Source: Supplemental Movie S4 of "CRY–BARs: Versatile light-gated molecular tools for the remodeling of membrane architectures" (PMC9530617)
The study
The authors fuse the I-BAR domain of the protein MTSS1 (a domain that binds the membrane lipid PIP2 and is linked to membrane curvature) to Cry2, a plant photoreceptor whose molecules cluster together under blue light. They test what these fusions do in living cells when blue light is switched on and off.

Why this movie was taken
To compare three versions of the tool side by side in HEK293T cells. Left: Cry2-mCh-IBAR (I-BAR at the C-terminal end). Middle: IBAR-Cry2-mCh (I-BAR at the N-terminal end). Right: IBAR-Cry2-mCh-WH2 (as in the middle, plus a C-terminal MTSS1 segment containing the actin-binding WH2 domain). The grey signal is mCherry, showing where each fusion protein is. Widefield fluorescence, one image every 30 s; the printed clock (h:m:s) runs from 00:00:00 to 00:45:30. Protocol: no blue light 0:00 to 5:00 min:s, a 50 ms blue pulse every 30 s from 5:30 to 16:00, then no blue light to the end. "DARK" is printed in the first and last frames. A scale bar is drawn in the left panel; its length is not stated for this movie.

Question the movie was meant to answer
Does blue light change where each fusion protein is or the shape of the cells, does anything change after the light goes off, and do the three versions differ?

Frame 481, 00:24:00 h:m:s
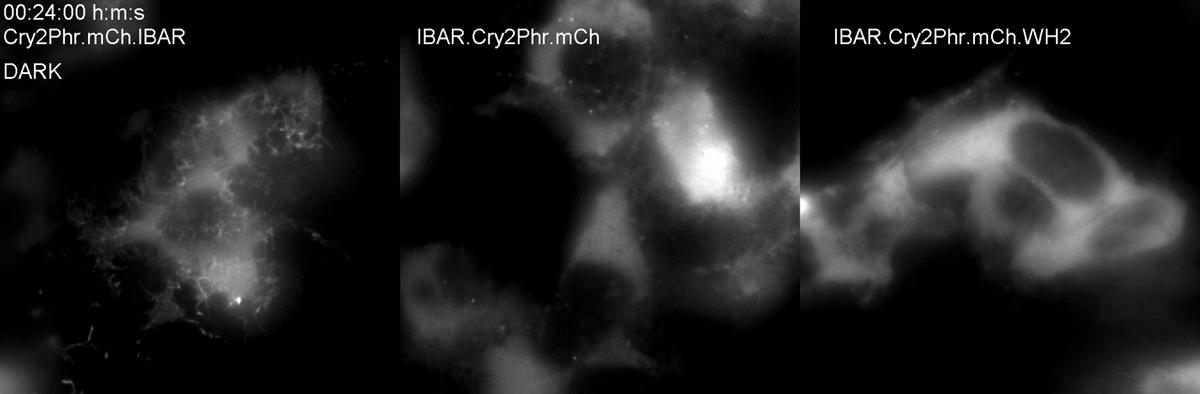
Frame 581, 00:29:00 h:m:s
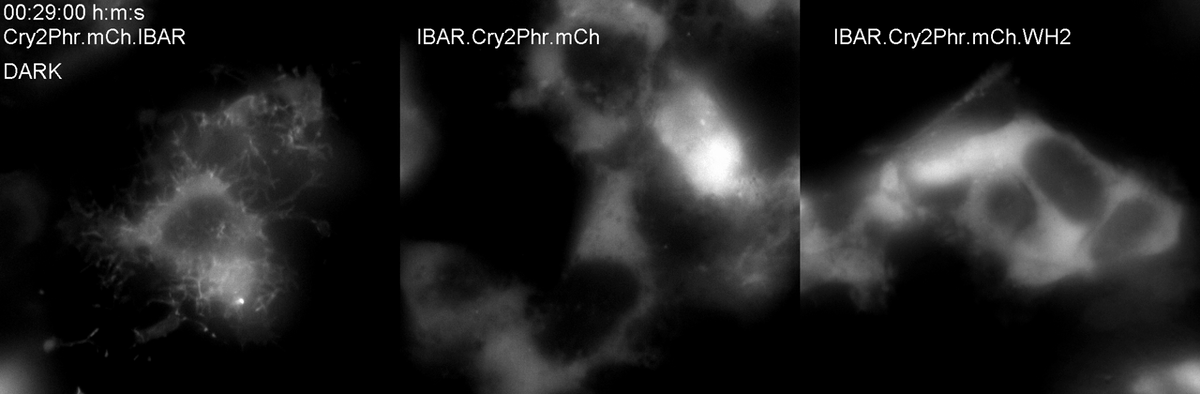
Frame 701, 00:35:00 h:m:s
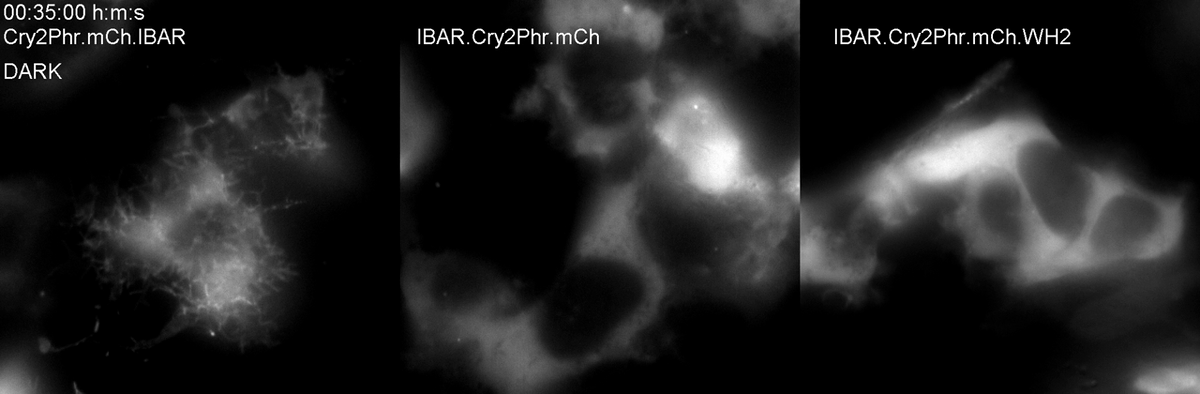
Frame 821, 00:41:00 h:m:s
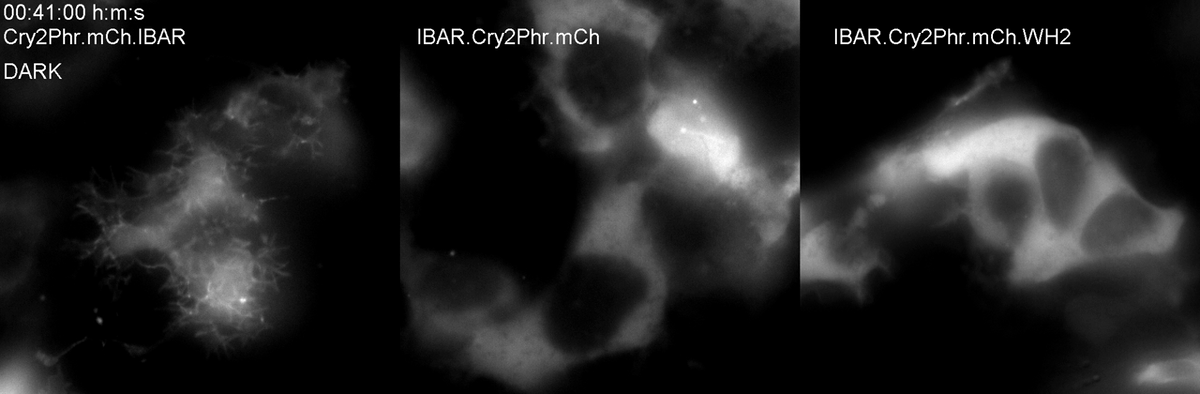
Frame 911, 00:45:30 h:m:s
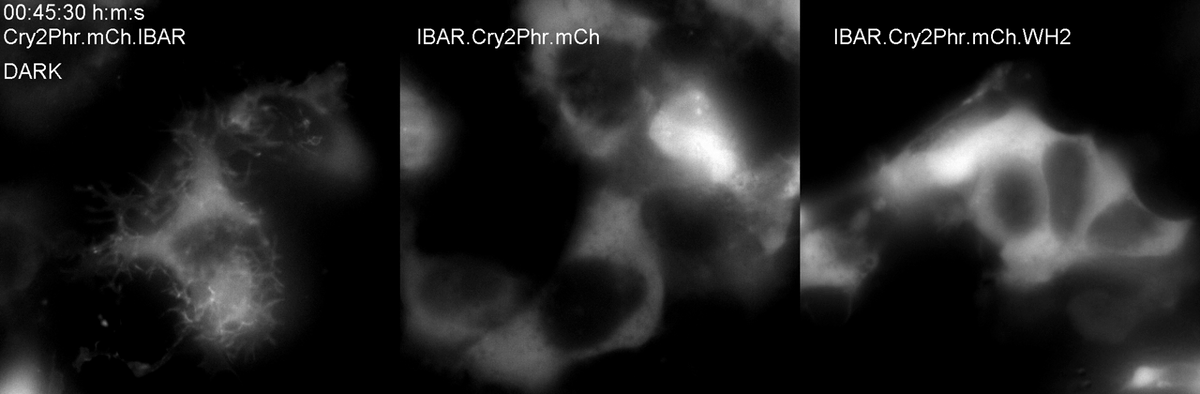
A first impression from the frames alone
Cry2-mCh-IBAR network returns denser and spikier than its pre-light state. Seen: the cell starts with faint fine texture, coarsens under light, and from about 20:00 regrows threads that become a dense branching fringe by 35:00 and spikes on a star-shaped outline by 45:30. It does not simply return to its first state. Inference: clustering may leave a lasting change in membrane or cortex, clusters may seed new protrusions as they dissolve, or retraction may be followed by overgrowth. The network was already growing before light, so a slow time trend is a strong alternative.

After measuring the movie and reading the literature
Cell fringe regrows after light; excess unproven
After the blue light stops, this one cell group regrows a branching fringe, but a dimmer fringe was already there before the light, and whether it ends up spikier than before cannot be settled from these movies.

The tests that would decide this are missing: a never-lit cell of the same construct, focal stacks, and a second light cycle. What follows rests on one field in S4 and one field in each of three other movies.

The fusion in the left panel carries a domain that coats and supports thin membrane protrusions. Light clusters it, protrusions clump and the cell draws in; in the dark they return. The reader saw them return denser and spikier than at the start.

The regrowth is real. Fringe length per unit of outline was 0.49 just before light, 1.24 at 29-31 min and 0.74 at the end. Compared with the pre-light value it was higher near 30 min at nine of nine threshold settings and at the end at seven of nine. So the excess is not a single-threshold effect, but it peaks and declines.

The starting state was misjudged. Brightened, the pre-light frames show a broad, flat, branching net, and all four widefield fields of this construct carry protrusions before light. In S4 the pre-light measure more than doubles within five minutes while a debris speck sharpens, which I read as focus drift. A blur of 1.5-2 pixels turns the 5:00 value into roughly the 0:00 value, and takes the 35:00 image below 5:00. Speaking against this as the full answer, threads at 5:00 were as fine as later ones.

Other movies are divided. S2, after about 30 min dark, ends with more fringe, bunched into ruffles with holes; S1B is slightly up after about 6 min; S1A is well below baseline after about 10 min. In S4 the N-terminal construct falls back close to its start and the WH2 construct hardly changes, so imaging time alone does not build a fringe in those two constructs.

The paper reports the recovery: 'full reversibility' after 30 min, with area about -18% in light and +25% in the dark. I found no protrusion count after dark recovery. Earlier work shows that I-BAR domains alone give stable protrusions, so the fringe itself is the ordinary phenotype.

Committed view: reported reversal against a dim and at first defocused baseline, about 60%; real overgrowth after release, about 25%; a slow trend unrelated to light, about 15%. Lasting change of membrane or cortex, and seeding by dissolving clusters, are untested.

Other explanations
1. Real overgrowth after release (about 25%). For: S4, S2 and S1B end or peak above baseline. Fig. 4B shows about -18% area in light and +25% in dark (n = 6); if the second is relative to the end of light this is about 1.02 of the start, so recovery and not clear overshoot in area (the base was not stated in the text I searched). Against: S1A is below baseline after 10 min dark; focus unmatched; S4 falls after 30 min.
2. Slow trend independent of light: spreading, movement or accumulation of the fusion (about 15%). For: the rise begins before light; no never-lit control of this construct. Against: the middle and WH2 panels show little or no net rise, but they are other constructs.
3. Lasting change in membrane or cortex, or clusters seeding new protrusions: mechanisms within rival 1, untested; no cluster was followed into a protrusion.
4. Display rescaling: unlikely; panel mean stays 21-25 and the ridge measure is background-normalised.

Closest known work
Nearest: PMC9530617 (source, opened): same tool and same dark recovery, reported as cell area and not fringe density; what is left as new is only the possible excess of fringe after recovery. PMC2682576 (opened, passages): the IRSp53 I-BAR domain induces filopodia in B16F1 cells, mostly stationary, needing actin for long-term maintenance; same kind of fringe, no light or release step. PMC6385187 (opened, passages): I-BAR domains of several family members, MIM included, give stable protrusions; no optogenetics. PMC9998662 (opened, passages): light recruitment of MIM to the membrane failed to promote protrusion initiation or motility; recruitment and not clustering. PMC12113259 (abstract only): opto-RhoA GEF, retraction or protrusion; different pathway.

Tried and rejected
Whole-panel ridge length includes label and scale bar in some frames, so it was redone with masks and a fringe ring. The ring follows an intensity contour that lies in the blurred halo, so it can miss fringe inside the halo before light; nine threshold settings were used for this reason. Skeleton counts in S1A are limited by a bright body; a visual check agrees on incomplete recovery. S3 and S5 cannot test the claim. Six searches found no report of I-BAR overshoot after release.

